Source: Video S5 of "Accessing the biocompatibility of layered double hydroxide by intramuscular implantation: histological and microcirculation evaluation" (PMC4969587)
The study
The authors implant tablets of layered double hydroxide (Mg/Al or Zn/Al, chloride form) between the abdominal wall muscle layers of adult female Wistar rats, and examine the tissue 7 and 28 days later by histology and by live video microscopy of the small blood vessels.

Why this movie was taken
It is the surgical control at 7 days. The rat had the same incision and blunt dissection between the external and internal muscle layers, but no tablet was inserted. The abdominal wall muscle was filmed in vivo under anaesthesia by Sidestream Dark Field (SDF) imaging, which lights the tissue with pulsed, polarized green LED light. No dye or genetic label is used; the picture is greyscale, and blood shows dark because haemoglobin absorbs green light. Single panel, about 1 mm² of tissue per frame, containing muscle microvessels. Recorded in real time; no clock or scale bar is visible in the frames supplied, and the frame interval is not stated.

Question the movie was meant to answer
What do the muscle microvessels and the blood movement in them look like 7 days after the surgery alone?

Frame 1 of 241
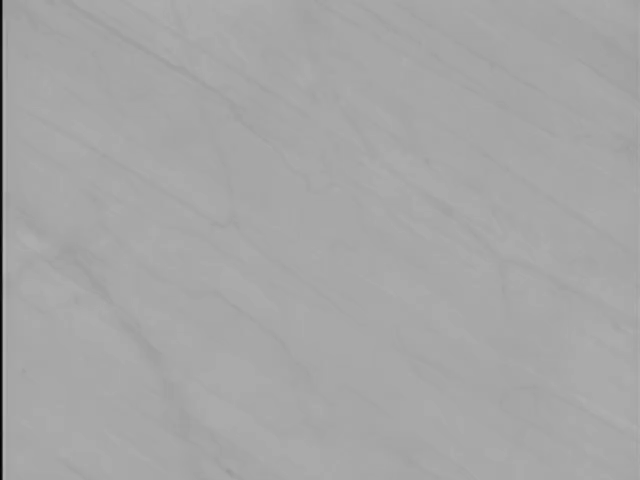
The abdominal wall muscle is fed by a microvascular bed laid out to match its fibres: arterioles deliver blood, long capillaries run between the fibres, short cross-branches link them, and venules drain them. In skeletal muscle generally, red cells pass through these capillaries nearly in single file, giving oxygen to the fibres, while arteriolar smooth muscle sets how much blood each group receives. Haemoglobin supplies the contrast here, so the film shows columns of red cells rather than vessel walls, and a capillary holding only plasma would be missed.

Seven days after blunt dissection without a tablet, the bed in this field contains blood and keeps its order. Thin red-cell columns run obliquely and nearly parallel, presumably along the fibres, and a few short oblique branches join neighbours. A wider, softer-edged vessel crosses at a steeper angle; it probably lies deeper and is a collecting venule or an arteriole, which only flow direction could settle. No dark pool of escaped blood or dense tangle of sprouts is visible, although the low contrast could hide small ones.

A single frame cannot show whether the blood is moving. The following frames test that, through shifting gaps and clumps of red cells within the columns, giving the surgery-only reference for the implanted muscle.

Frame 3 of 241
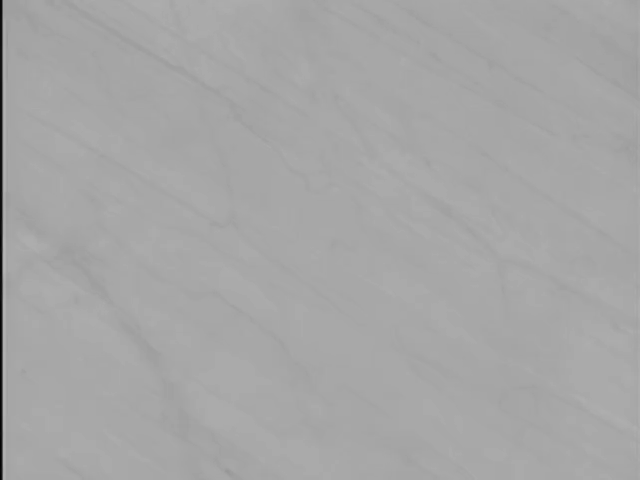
The capillary bed shows no resolvable change over these two frame steps. The vessel paths and junctions stay in place, and the whole bed moves by only about 1 µm. Red cells still fill the two forks and the fibre-parallel columns. The small differences in darkness along them, including those in the short branch below one junction, are no larger than the recording noise. The image is also coarse here, so fine gaps between red cells would be smoothed away.

In muscle capillaries generally, red cells travel in uneven trains separated by plasma. Movement would therefore show as a pale gap or a dark clump advancing along a fixed path. No such feature can be followed over so short a time, so neither direction nor speed can be read yet. The wider vessel keeps its calibre and still cannot be called an arteriole or a venule.

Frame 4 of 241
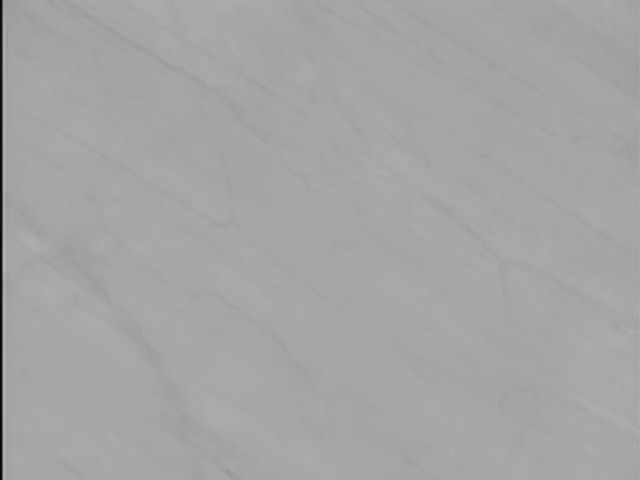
The capillary bed again shows no resolvable change over this single frame step. The forked capillary and its two branches still hold red cells, and the neighbouring fibre-parallel columns keep their paths. Small differences in darkness along them are no larger than the frame-to-frame noise.

An unchanged pattern does not mean the blood has stopped. In resting rat spinotrapezius muscle, red cells move through capillaries at about 0.24 mm per second on average, and most capillaries carry them [PMC8087980]. If the frames are about 40 ms apart, which is a guess, each cell would advance about 10 µm, only one or two cell lengths, and closely packed cells would replace one another with little change in haemoglobin absorption. Moving and stalled columns would therefore look alike here, and telling them apart needs a plasma gap that can be followed through several frames.

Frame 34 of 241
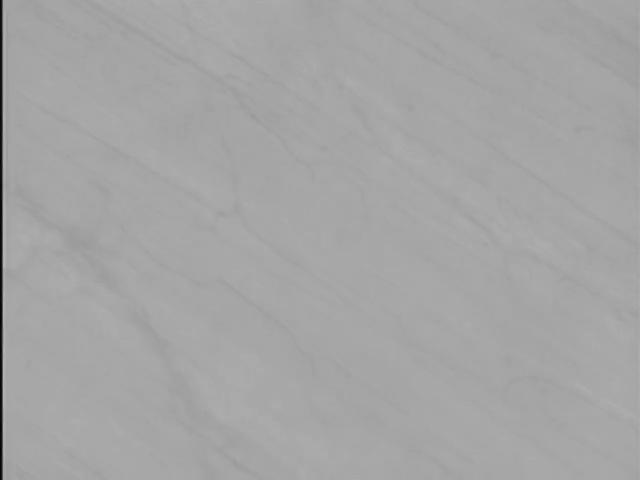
Blood is flowing through the capillaries. Between about frames 8 and 17 a pale gap in the red-cell column runs along the capillary leading into the far-side junction, passes the junction and continues into the branch beyond. It advances roughly 24 µm per frame, while the vessel itself stays put in the muscle. Such a gap is most likely plasma between two trains of red cells, although a white cell would also lack haemoglobin.

Speed and direction differ between neighbours. Beside the upper capillary, red-cell clumps creep toward the far side at about 3 µm per frame. In a short fibre-parallel capillary on the near side, they creep the opposite way at about 2 µm per frame. Uneven flow is normal in muscle, because capillaries connect arteriolar and venular ends with different pressures.

The wall also moves under the probe, one way and then back, ending about 17 µm from where it was. The forks, kinked capillary and wide vessel share that movement. The short branch below one fork looks fainter, but coarse recording through the last part of the interval explains that as well as a loss of red cells. The wide vessel keeps its calibre.

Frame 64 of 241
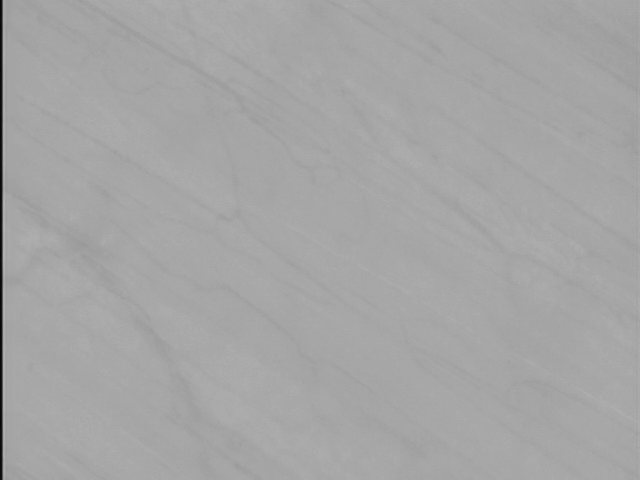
Separate trains of red cells pass along the capillaries beyond the far-side junction. In one of them a pale gap followed by a short dark column advances toward the far side at about 9 µm per frame between roughly frames 52 and 64. The wall shifts by no more than about 11 µm in all, so this is movement of blood within the vessel. Short columns with plasma between them are how red cells usually travel in muscle capillaries, and they make oxygen delivery to each fibre uneven from moment to moment.

Clumps beside the upper capillary still creep toward the far side at 2–3 µm per frame, and those in the short near-side capillary still creep the other way. Perfusion is therefore uneven, but it is not arrested.

Many thin columns are now more distinct, including a curved cross-branch. Fine detail sharpened across the whole field at once, which argues for image quality rather than capillary recruitment. The wide vessel shows fine streaks, but none can be followed along it. In a vessel this wide many cells overlap, so its direction and type remain open.

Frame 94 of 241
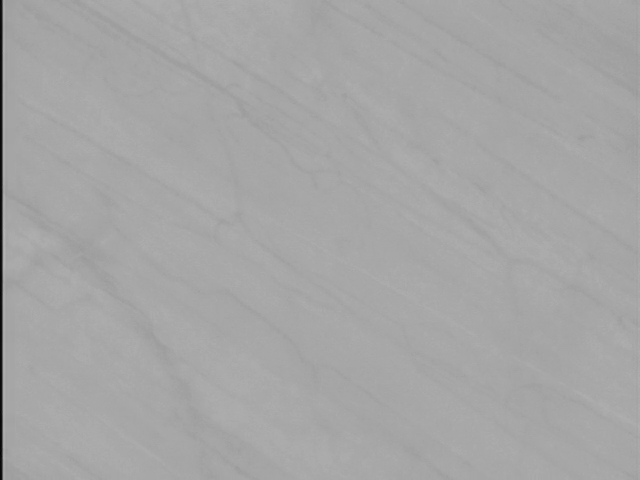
A long red-cell train moves into a capillary beyond the far-side junction behind a conspicuous pale gap. From about frame 63 the gap runs toward the far side at roughly 14 µm per frame. Soon after it passes a short side spur, near frame 76, it slows to about 7–8 µm per frame, and the vessel refills with red cells behind it. Blood leaving through the spur could slow the rest, but a fall in the driving pressure at that moment would look the same. The gap is probably plasma, though a white cell cannot be excluded.

The parallel neighbour of the upper capillary carries clumps the same way at only about 3 µm per frame, so adjacent fibres receive blood at quite different rates.

The bed swings by about 25 µm between roughly frames 77 and 85 and then partly returns, ending about 10 µm away. This is movement of the wall or probe. The fine branches keep their paths, and the short hook below the central fork becomes clearer. In the wide vessel the streaks still cannot be followed, so its flow direction is unknown.

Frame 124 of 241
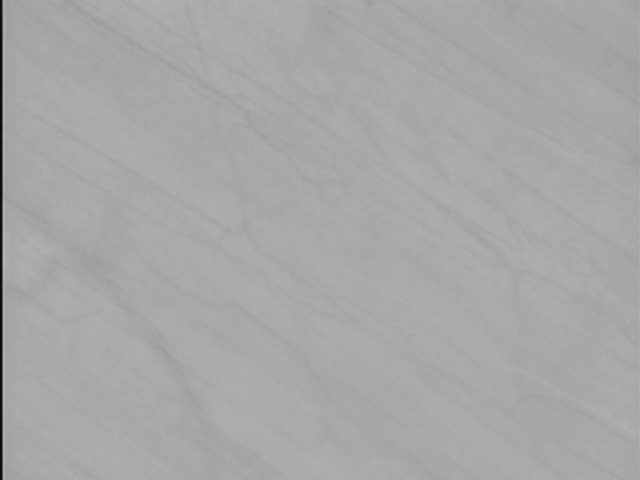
Red cells finish refilling the capillary beyond the far-side junction. The pale gap leaves that capillary at the far side by about frame 106, still moving at 7–8 µm per frame, and an unbroken column follows it. Other capillaries remain slow: beside the upper capillary, clumps advance at about 3 µm per frame. A darker clump in the thin capillary leading to the small loop probably also drifts toward the loop, which would make the loop a route for blood rather than a dead end.

The muscle bed stays filled, and its branches keep their connections. The curved cross-branch and the side branch beside the wide vessel are slightly clearer, and the steep branch into the central fork hardly changes. Much fine detail was lost across the whole field at once near frame 102 and then recovered, which is a recording effect and not red cells leaving the vessels.

The wide vessel shows no sustained calibre change and no streak that can be followed. The whole bed shifts by roughly 20 µm, as expected from wall or probe movement.

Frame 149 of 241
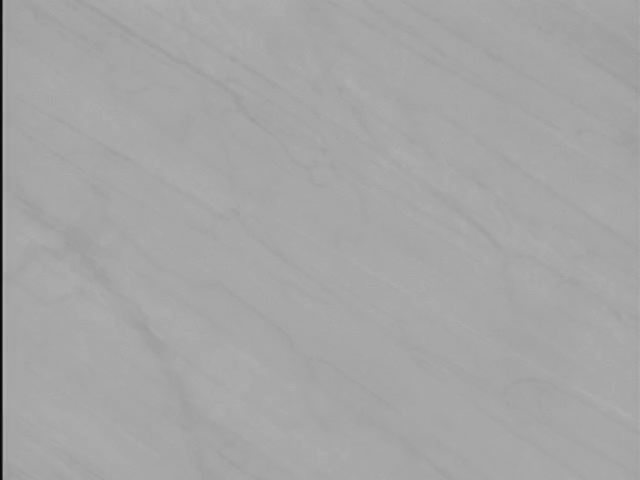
Another pale gap passes along the capillary leading to the far-side junction, reaching the junction at about frame 136. It moves at about 12 µm per frame, half the speed of the gap that took this route early in the film, so flow through one capillary varies with time. A gap is then followed in the branch beyond the junction from about frame 145, probably the same one. Beside the upper capillary, red-cell clumps continue their slow drift toward the far side.

The wall slides by about 27 µm, mostly over the last eight frames. The near-side vessels, including the kinked capillary and the middle of the wide vessel, move roughly 10 µm or more further than the small loop and central fork. The bed therefore does not move as one rigid sheet: these vessels probably lie in a deeper layer, or the muscle tilts or shears.

Fine detail falls across the whole field at frame 148, which explains why thin capillaries look faint and the wide vessel smoother. A compact dark patch lies on the wide vessel where a side branch meets or crosses it; overlapping vessels fit that at least as well as converging red cells.

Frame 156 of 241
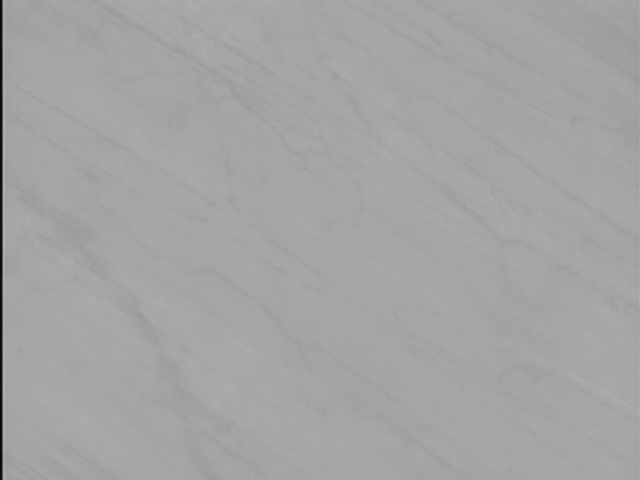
Blood keeps flowing beyond the far-side junction. A pale gap in the branch leaving it advances toward the far side at roughly 16 µm per frame until about frame 152, when it reaches the end of the stretch that can be followed. The connections of the bed are unchanged.

The steep branch running into the central fork and the curved cross-branch beyond the small loop are both clearer than at frame 149 and lie on their earlier paths, so red cells were probably in them throughout. Fine detail recovers across the whole field at the same time, so better recording explains this more simply than capillaries opening.

The bed moves by roughly 20 µm. In the wide vessel, the dark patch persists beside the same side branch and travels with the tissue. A passing clump of red cells should have been carried along the vessel, so a fixed junction, bend or overlap explains the patch better. The vessel looks thinner between darker stretches, but its overall calibre has not changed, so this is not evidence of constriction. Its flow direction cannot be read.

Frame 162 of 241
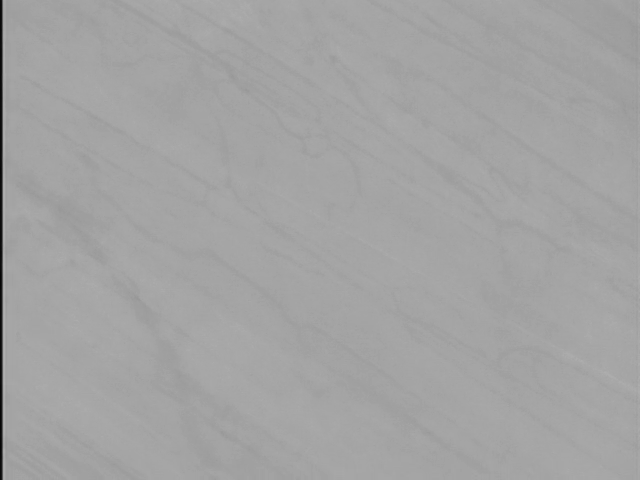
The abdominal wall slides again, and its capillaries keep their blood throughout. The far-side junction, the small loop, the kinked capillary and the dark patch on the wide vessel all shift in nearly the same direction by roughly 27 µm. The slide is slow at first, and a single step near frame 161 covers about 11 µm. That change of pace fits a breathing movement or a probe slip, and one interval cannot separate them.

No capillary blanches during the slide. Pressing a probe on muscle can empty its thin vessels, so persistent red-cell columns argue against strong compression here. Over so few frames, with the wall moving this fast, no gap can be followed reliably, so this interval neither confirms nor contradicts the flow seen earlier.

The narrow looped branch beside the far-side junction keeps both limbs, and the steep branch into the central fork is still visible, though fainter. The dark patch again travels with the wall, which supports a fixed feature of the wide vessel, whose own flow direction remains unreadable.

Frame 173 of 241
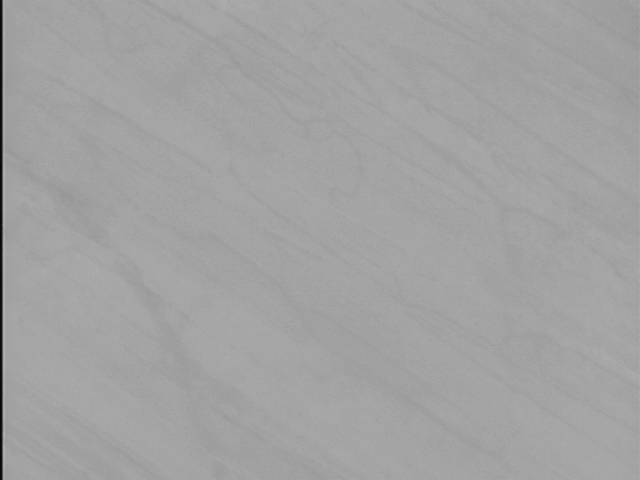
The red-cell column in the fibre-parallel capillary that runs into the central fork begins to draw away toward the fork, leaving a pale, plasma-filled stretch behind it. Its trailing end creeps at only about 1.5 µm per frame. This is a gap in the supply reaching that capillary rather than closure of the vessel, because the column ahead stays dark and connected. An arteriolar or branch-point change upstream could cause it, and so could a pressure change from the sliding wall; the film does not show which.

The muscle slides by about 23 µm, with a jump of roughly 7 µm in the final step. The steep branch into the central fork is faint but traceable until just before the end, then fades along most of its length. Emptying about 150 µm within a frame or two would require faster movement than any gap followed so far, so defocus or motion blur is likelier.

The small loop and the curved cross-branch beyond it stay clear, including the hooked end of the cross-branch. The wide vessel's patch remains dark, and its streaks still give no direction.

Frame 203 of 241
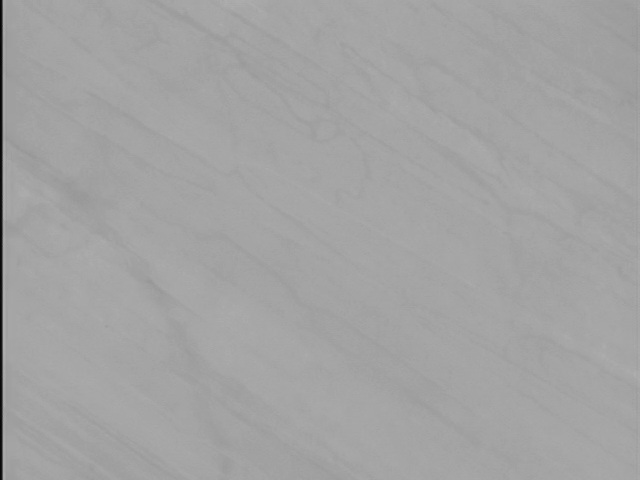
Fast and slow capillaries now lie in the same small piece of muscle. Beyond the far-side junction a long pale gap sweeps along one capillary between about frames 180 and 196 at roughly 15 µm per frame, followed by a red-cell column and then, from about frame 200, by another gap. Meanwhile, in the capillary feeding the central fork, the trailing end of the red-cell column retreats at only about 1.5 µm per frame, and the pale stretch behind it lengthens.

The short near-side capillary that carried clumps away from the far side early in the film now carries them toward it, at about 1 µm per frame. Its flow has reversed. Cross-linked capillaries can do this when the pressures at their two ends are nearly equal, but what changed the balance here is not shown; the large wall slide just before is one candidate.

The wall moves up to about 19 µm and then largely returns, ending about 8 µm away. The upper part of the steep branch into the central fork is traceable again, which supports defocus over emptying. The wide vessel's dark patch stays at one site, as a bend, junction or overlap would.

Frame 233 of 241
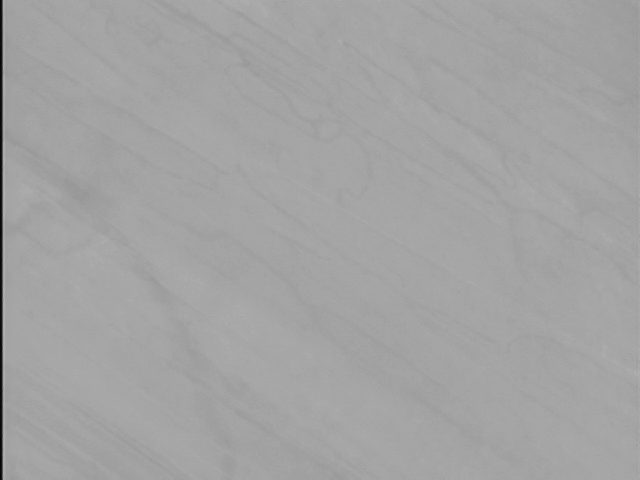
Plasma gaps continue to pass through the bed. The second gap in the capillary beyond the far-side junction runs to the far side by about frame 216 at roughly 17 µm per frame. Between about frames 211 and 223 another crosses an arched capillary elsewhere on the far side at about 11 µm per frame. In the capillary feeding the central fork, the trailing end of the red-cell column still creeps forward at about 1.4 µm per frame, having retreated several tens of micrometres, so this vessel carries blood slowly but has not stopped.

The wall swings by about 17 µm, returns, and then becomes steady, ending about 4 µm from where it began. The steep branch into the central fork becomes traceable along nearly its whole length early in the interval and fades again by the end. This swing could have changed the depth in focus, so defocus remains likelier, but intermittent red-cell entry is not excluded. The small loop and curved cross-branch stay visible.

In the wide vessel, the dark patch stays at the same site. Flow should have carried a red-cell clump away, so a fixed bend, junction or overlap still fits best.

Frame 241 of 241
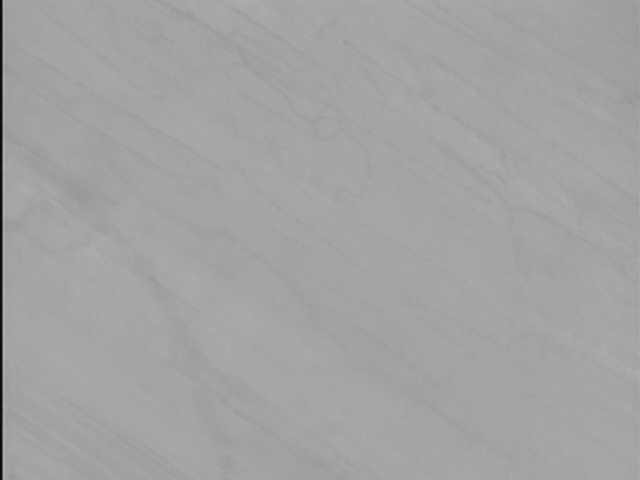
The muscle bed ends the recording intact and perfused, with only about 2 µm of net movement over these last frames. The small loop, curved cross-branch and far-side junction keep their places. The red-cell column in the capillary feeding the central fork still has its pale stretch behind it, and its trailing end moves too little in so few frames to add a new speed.

The wide vessel keeps its course and its fixed dark patch, with no sustained narrowing. Small differences in the clarity of fine branches are close to the noise and do not show capillaries opening or closing.

Across the film, seven days after dissection alone, the muscle shows an ordered, connected network with no visible haemorrhage or lasting loss of a vessel. Blood moves in it: gaps and trains of red cells pass along several capillaries, mostly toward the far side. They cover from about 1 to 24 µm per frame, and one slow near-side capillary reverses. Flow in the wide vessel could not be followed, so its direction and type remain unknown.

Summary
Abdominal wall muscle is supplied by long capillaries running along its fibres, joined by short cross-branches and served by larger arterioles and venules. Haemoglobin reveals the red-cell columns in this movie. With no clock, times are frame numbers, and distances assume a field about 1 mm across.

At frame 1 the bed is ordered and blood-filled, with fibre-parallel columns, forks and one wide vessel crossing more steeply. Pale gaps and trains of red cells then move along the capillaries: through the far-side junction (frames 8–17 and 120–136, about 24 and 12 µm per frame), along capillaries beyond it (52–64, 63–106, 180–196 and 203–216, about 8–17 µm per frame) and along an arched capillary (211–223, about 11 µm per frame). Others are slow, including the one feeding the central fork, whose column retreats at about 1.5 µm per frame from about frame 166, leaving a pale stretch.

The wall moves back and forth, then slides about 95 µm mostly one way between frames 141 and 182, and ends about 80 µm from its start. Near-side vessels shift up to about 15 µm relative to the rest, as vessels at different depths would. Fine branches fade and return along their old paths, through changing depth and recording quality. The wide vessel stays about 23 µm across, and the network remains connected at 241.

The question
The movie largely answers. For structure, seven days after surgery alone, the muscle has ordered, connected, blood-containing microvessels, with no visible haemorrhage, widespread dense sprouting or lasting vessel loss. A small group of fine, tortuous capillaries lies beside the upper capillary. Low contrast could hide small lesions, and empty capillaries would be missed.

For blood movement, flow is present in several capillaries, mostly toward the far side, at speeds differing more than tenfold. If the frames are about 40 ms apart, a guess, this is roughly 0.03–0.6 mm per second, spanning the 0.24 mm per second average reported in resting rat spinotrapezius muscle [PMC8087980]. This agrees with the authors' description of continuous flow in this control, although single capillaries are supplied unevenly. Flow in the wide vessel could not be followed, and normality also needs comparison with unoperated muscle.

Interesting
1. A short near-side capillary carries clumps away from the far side early (about 9–60) and toward it late (about 190–230), with moderate to high confidence. Nearly equal pressures at its two ends, disturbed by the wall slide or by arteriolar tone, could reverse it (low confidence in the cause). Recording respiration, probe pressure and arteriolar diameter with labelled red cells would test this.

2. One gap slows from about 14 to 7–8 µm per frame soon after passing a side spur (near 76). Blood may leave by the spur, the driving pressure may fall, or a white cell may be slowing in the lumen (low confidence in each). Labelled plasma and leukocytes would distinguish these.

3. A tiny ring-like loop, with a curved, hooked cross-branch beyond it, lies on the upper capillary path, and red cells probably move into it, so it is a route rather than a dead end. It and the tortuous group might be normal links or post-surgical growth; a tortuous capillary also occurs in the paper's day-28 control (Video S6). Compare unoperated muscle, and stain for CD31, NG2 and Ki67.

4. The wide vessel's dark patch beside a side branch travels with the wall (149, 156, 203 and 241). A bend, junction or overlap is likely (moderate confidence); adherent cells are less likely. Depth-resolved imaging would tell.

